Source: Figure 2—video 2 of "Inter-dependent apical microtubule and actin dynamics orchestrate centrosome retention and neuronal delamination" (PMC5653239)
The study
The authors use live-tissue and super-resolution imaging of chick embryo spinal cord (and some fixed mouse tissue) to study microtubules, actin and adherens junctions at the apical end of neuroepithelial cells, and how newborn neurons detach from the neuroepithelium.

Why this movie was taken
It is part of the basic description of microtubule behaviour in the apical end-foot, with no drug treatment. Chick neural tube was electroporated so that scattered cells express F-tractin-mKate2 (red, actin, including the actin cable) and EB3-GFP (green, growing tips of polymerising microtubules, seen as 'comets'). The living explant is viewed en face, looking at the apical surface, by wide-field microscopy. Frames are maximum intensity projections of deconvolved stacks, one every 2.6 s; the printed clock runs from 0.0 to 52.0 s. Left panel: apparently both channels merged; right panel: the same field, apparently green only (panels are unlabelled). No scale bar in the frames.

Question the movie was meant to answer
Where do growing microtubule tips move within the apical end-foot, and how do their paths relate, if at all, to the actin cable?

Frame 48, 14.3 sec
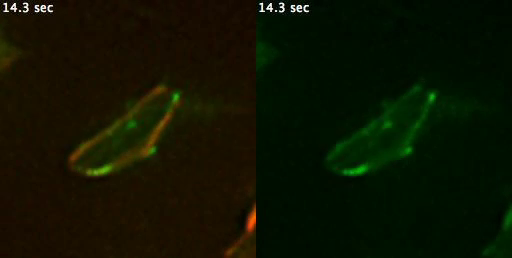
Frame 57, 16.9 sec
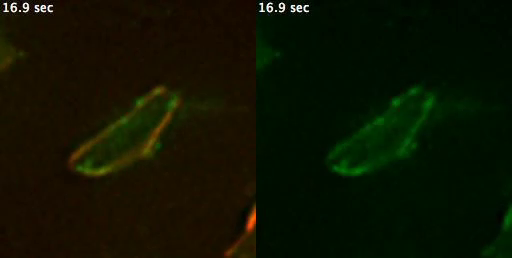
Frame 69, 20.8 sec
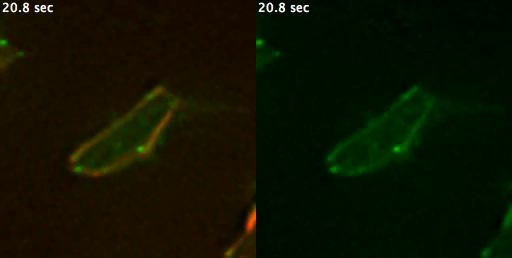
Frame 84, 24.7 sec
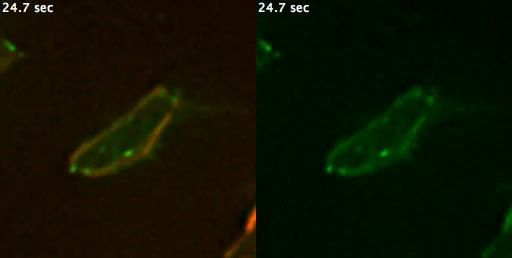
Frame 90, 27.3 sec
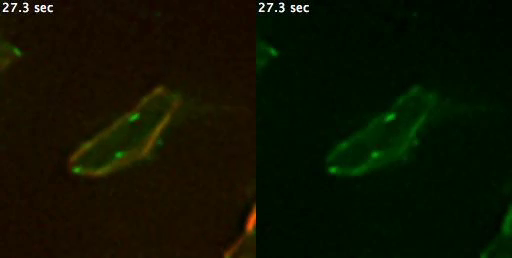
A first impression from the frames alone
Two growing tips in succession use the same off-cable route, and the second resumes where the first faded. Seen: an EB3 comet arriving from the broad end overshoots the F-tractin rim at the bend (about 13-18 s), curves toward the narrow end outside the cable and fades. A weak spot lies at nearly the same place around 24.7-27.3 s. From there a tip runs parallel to the cable but clearly outside it for over 10 s on the printed clock, reaching the narrow-end corner at about 41.6-42.9 s. The notes treat these as unrelated puncta. Inference: the cell may have a second, sub-apical microtubule track beneath or outside the cable outline, with the second comet being either rescue of the first microtubule or growth along an older one. A route in an EB3-expressing neighbour is the main alternative. If it is the same cell, the rim seen in projection is not the only edge-associated route.

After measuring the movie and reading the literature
Two microtubule tips meet end-to-end outside actin ring
In one chick neural-tube cell, one growing microtubule tip left the actin ring and faded about 0.45 µm outside it, and some 6 s later a tip lit up at nearly the same spot and grew on; this was seen once, and whether it is the same microtubule is unknown.

What cannot be tested comes first. The movie has no membrane marker, no depth and no label for the microtubule itself, so whose cytoplasm the tips are in, and whether they belong to one microtubule, remain inferences. The event was seen once, in one cell.

What is seen is clear. In the 41 distinct images a first tip runs along the broad-end cable, passes the bend at 13 s and drifts out until it lies about 0.45 µm outside the actin ridge at 19.5 s. It slows and fades, and the place is dark at 22.1-23.4 s. From 27.3 s a secure spot sits about 1 px from the first tip's path and about 2 px short of its end. It hardly moves for about 3 s, then grows parallel to the cable, 0.45-0.54 µm outside it, to the narrow-end corner. The two paths join end to end; they share only 2-3 px. A third tip leaves at the same bend but goes straight out and stalls, so three off-cable tips do not make one track.

The likely setting is a thin sub-apical skirt of the same cell. The first tip comes from this cell's own cable. When both tips are absent, green haze outside the bend-side rim is 0.34 of rim height at 8 px, against 0.21 at the bottom and 0.12 at the upper left, with red at background. The bottom rim's share makes this a difference of degree, and a dim neighbour is not excluded, above all for the second tip.

The link between the tips is weaker. Elsewhere in this movie 6 of 46 track ends, or 2 of 31 outside the crowded broad end, are followed by a start within 3 px, so such matches happen without any special cause. Tip 1 broadens slightly as it fades, as a tip leaving focus might; tip 2 appears sharp. Pause and regrowth, a second microtubule in the same space, and focus all remain open.

The source paper stresses close alignment with the cable. Figure 2B stops following the first tip at 11.7 s, the distance here exceeds the plotted range in Figure 2F, and the trail in video 3 shows the outside line. Figure 4B has microtubule spikes projecting from the ring. A 2022 paper describes EB3 comets in sub-apical lateral protrusions, so off-cable tips are not new. None of the four other movies gave an independent repeat; spots in video 4 did not form a track. What is left is one end-to-end event, checkable in the original z-stack.

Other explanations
1. Neighbouring cell. For: mosaic labelling, no membrane marker. Against: tip 1 comes from this cell's cable; no adjacent bright cell in the full field. About 5% for tip 1; 10-15% for tip 2, which has no visible link to the cable.
2. Noise, drift, compression. Against: secure spots are 24-70x background SD, drift 0.3 px. Excluded except for the spots at 24.7-26.0 s.
3. Depth: projections of 5-8 sections 0.5 µm apart. For: tip 1 slows and its fitted width goes from 2.5±0.1 to 3.1±0.3 px as it fades; tip 2 is at first nearly still; some microtubules run basal to the junctions. Against: tip 2 appears narrow (2.3±0.1 px), not blurred; but width was also 3.1 at 18.2 s with tip 1 bright, so it is weak evidence either way. Not excluded.
4. Same microtubule resuming. For: 1-2 px match after about 6 s dark. Against: n = 1; EB3 does not show a shrinking or paused lattice.
5. Coincidence. In this movie 6 of 46 track ends had another track start within 3 px, 2-7 images later; outside the crowded broad end it was 2 of 31. A time shuffle expects 2.6 of 44, about 6%. The match is thus not rare enough to prove a link, and it was picked after the event.

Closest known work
Nearest, opened: PMC8995095, a 2022 paper on the same tissue. Same: sub-apical lateral protrusions below N-cadherin junctions, in all cells observed, with F-tractin and with EB3 comets moving base to tip in most protrusions. Differs: here tip 2 runs roughly parallel to the cable and starts where tip 1 faded. Left as new: only that single end-to-end event and the cable-parallel run.
PMC5653239 (source, opened): rim, radial and apico-basal microtubules; the trail is visible without comment.
PMC7280784 (not opened, abstract only): lattice repair and rescue, general background. PMC8284659 (not opened, abstract only): microtubule bundles in axons, background.

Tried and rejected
Inside/outside distances from a red-threshold mask: the mask did not fill the cell and called an internal comet outside, so they were dropped. Whole-movie shuffle of track ends and starts: 6 of 44 against 2.6 expected, p = 0.026; the listed pairs are mostly in the crowded rim and do not include tip 1/tip 2, so it is used only as a base rate. Fixed-polygon haze: bend-side skirt 19.3, upper-left 25.4, background 14.4, which alone runs against the skirt; rejected because the upper-left polygon touched the rim, and replaced by rim-aligned profiles. Video 4 off-cable run: withdrawn as a track. My earlier 12% chance estimate was geometric and is replaced by the counted base rate. Red rises of about 5-15 counts under most comets follow green brightness and were treated as probable bleed-through.

